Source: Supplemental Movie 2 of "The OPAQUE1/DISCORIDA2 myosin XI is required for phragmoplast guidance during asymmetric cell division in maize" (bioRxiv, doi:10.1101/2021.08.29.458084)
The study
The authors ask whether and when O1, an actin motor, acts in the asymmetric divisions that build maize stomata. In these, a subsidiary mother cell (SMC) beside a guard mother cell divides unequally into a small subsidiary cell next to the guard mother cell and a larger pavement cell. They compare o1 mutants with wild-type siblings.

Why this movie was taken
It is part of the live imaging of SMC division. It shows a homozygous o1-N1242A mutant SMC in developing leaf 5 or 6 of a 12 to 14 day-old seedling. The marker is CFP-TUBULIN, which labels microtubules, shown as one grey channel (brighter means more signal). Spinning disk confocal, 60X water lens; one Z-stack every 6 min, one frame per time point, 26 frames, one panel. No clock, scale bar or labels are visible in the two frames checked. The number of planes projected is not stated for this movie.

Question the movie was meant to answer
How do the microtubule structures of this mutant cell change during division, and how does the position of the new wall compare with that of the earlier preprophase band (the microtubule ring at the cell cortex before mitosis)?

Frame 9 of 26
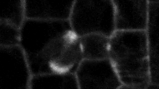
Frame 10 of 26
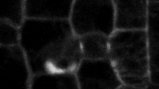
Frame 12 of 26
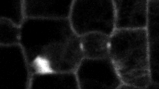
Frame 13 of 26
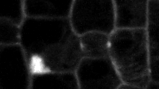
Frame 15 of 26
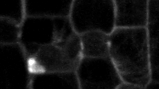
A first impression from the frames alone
The misplaced boundary curves around the wrong nucleus. Seen: the front passes between the end wall and a rounded dim area, probably the deeper daughter's nucleus (clearest in frames 14-15 and 19). The final tubulin line bends away from the guard mother cell and is concave toward that nucleus. Known: a normal subsidiary wall curves around the subsidiary nucleus and joins the wall at both band sites. Here the curvature is reversed at the failed end. Inference: once steering to the band site fails, the front may take a default path along the daughter nucleus and its perinuclear microtubules or along the cytoplasm rim, so it would be steered by another cue and not wander at random. A simpler reading is that the vacuole and end wall leave only that route.

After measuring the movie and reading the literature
Misguided new wall bends along the end wall
In one maize mutant cell the misplaced new wall bends around the wrong daughter nucleus while its growing edge stays pressed against the cell's existing end wall, and nothing measured here shows that the nucleus steered it, although this could not be ruled out.

The deciding tests could not be run: there is no nuclear marker, no depth information and only one measured cell. What follows describes that cell.

Maize subsidiary mother cells normally guide the phragmoplast to the site marked by the preprophase band, and the new wall bows around the small subsidiary nucleus, as in the wild-type and mildly affected mutant movies. In this o1 cell one edge reaches its site and the other strays. The first reader saw the misplaced wall bend the other way, around the deeper nucleus, and proposed the nucleus as a substitute guide.

The shape is real. After drift correction the front travels about 25 px in frames 9-15, between the end wall and a dim body that is probably the nucleus. Its lower edge is within 1 px of the end wall in 7 of 7 frames. From frame 19 a second tubulin ridge lies 5-6 px above that wall, where frames 3-7 had none. The line is concave toward the deeper body.

Steering by the nucleus is not supported. Front-to-nucleus spacing looked constant at 19-21.6 px, but pasting the same fronts onto frames with an unchanged nucleus gave 19.0-21.9 px in 7 of 7 cases. The measure is therefore uninformative. In 2 of 2 fixed mutant cells in Figure 2, judged by eye, the phragmoplast does not wrap the outer nucleus.

Some results go against my own reading. Distance to the end wall was no steadier (SD 1.02 px) than distance to the nucleus (0.91, biased). Two straight legs fit the whole line better (0.32 px) than one circle (0.91 px), but a circle fits the bend alone at 0.34 px, centred 6.4 px from the nucleus. In the paper's live-imaged misguided cells only 2 of 6 walls turn along an end wall, and one of those is this cell.

I therefore claim only that in this cell the stray front ran along the end wall. That the wall, or the lane between wall and vacuole, set the route is inference, about 55% likely. The nucleus may have settled into the corner afterwards: it appears to descend by more than the detector bias predicts, but it is unmarked.

The paper prints this wall in Figure 3C (labelled Cell 1, while the caption says Cell 2) and calls such phragmoplasts twisted and misguided, without discussing the route. Eight searches found no report of nuclear steering. The supplementary PDF and Figures S1-S6, S9 and S11 were not opened. Three-dimensional imaging with a nuclear marker in many o1 cells would decide.

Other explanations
1. Steering by the deeper nucleus or its microtubules (about 10%). For: adjacent throughout; bend near-equidistant (13-15 px) from the late nucleus; circle fits the bend. Against: constant spacing reproduced with an unchanged nucleus in 7 of 7 frames; bend circle centred 6.4 px off; in 2 of 2 fixed o1 cells in Fig. 2 with DNA stain, read by eye, the phragmoplast tip bends away past the nucleus (J) or the outer nucleus lies outside its convex side (K). Fig. S7B-C is ambiguous. Untested directly.

2. The nucleus settles into the corner after the wall is laid (about 15% as the whole reason for the fit; compatible with the best explanation). For: apparent descent from y about 44 (frames 9-12) to 53 (frames 14-15), beyond the y 44-48.5 produced in the bias test; the vacuole-side edge also falls at x 44-56 between frames 9 and 13. Against: the finder's errors reach about 8 px, and the nucleus is unmarked.

3. Projection of a tilted ring-shaped front (about 10%). For: crescent and U shapes in frames 9-10; plane number not stated for this movie. Against: the late ridge persists in frames 19-26.

The remaining 10% is for causes not listed.

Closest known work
Nearest opened: the source preprint 10.1101/2021.08.29.458084. Same cell and wall shape in Fig. 3C; it does not analyse the route. What is left as new is only a description, in 1 cell, of the front staying on the end wall.

PMC11234383 (passages opened): maize dcd1 and drug treatments; TAN1 is recruited where aberrant plates fuse. Same: off-site phragmoplasts. Differs: a marker at fusion sites; no nuclear contour in the passages read.

PMC13579333 (passages opened): stronger o1 alleles, about 60% misoriented phragmoplasts; no route analysis in the passages read.

PMC4171706 (passages opened): myosin VIII and actin guide the phragmoplast in moss and tobacco; notes that narrow cells constrain the spindle.

PMC10291019 (opened): commentary on the o1 paper. PMC10360171 (passages opened): normal maize division.

Not opened: the Plant Cell 2023 version of this paper, and Bellinger et al. 2023 (cited).

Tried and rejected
- Constant front-to-nucleus spacing (SD 0.91 px) as support for steering: rejected, reproduced in 7 of 7 frames with an unchanged nucleus.
- Distance to the end wall as a better predictor than distance to the nucleus: failed, SD 1.02 px.
- A general rule that misguided fronts follow the end wall: not kept, 2 of 6 figure cells by eye.
- Drift as cause of the bend: rejected, it persists after registration.
- Cytoplasm edge instead of a plate for the lower leg: less likely but not excluded; the second peak appears only after the front passed, and the dip between peaks is shallow.
- Eight literature searches: no title or opening reporting nuclear steering of a phragmoplast. Titles and abstracts only.
- Corrected from my first draft: the wall coordinates for S3, the size of the detector bias (up to about 8 px, not a few), and the omitted bend-only circle fit.

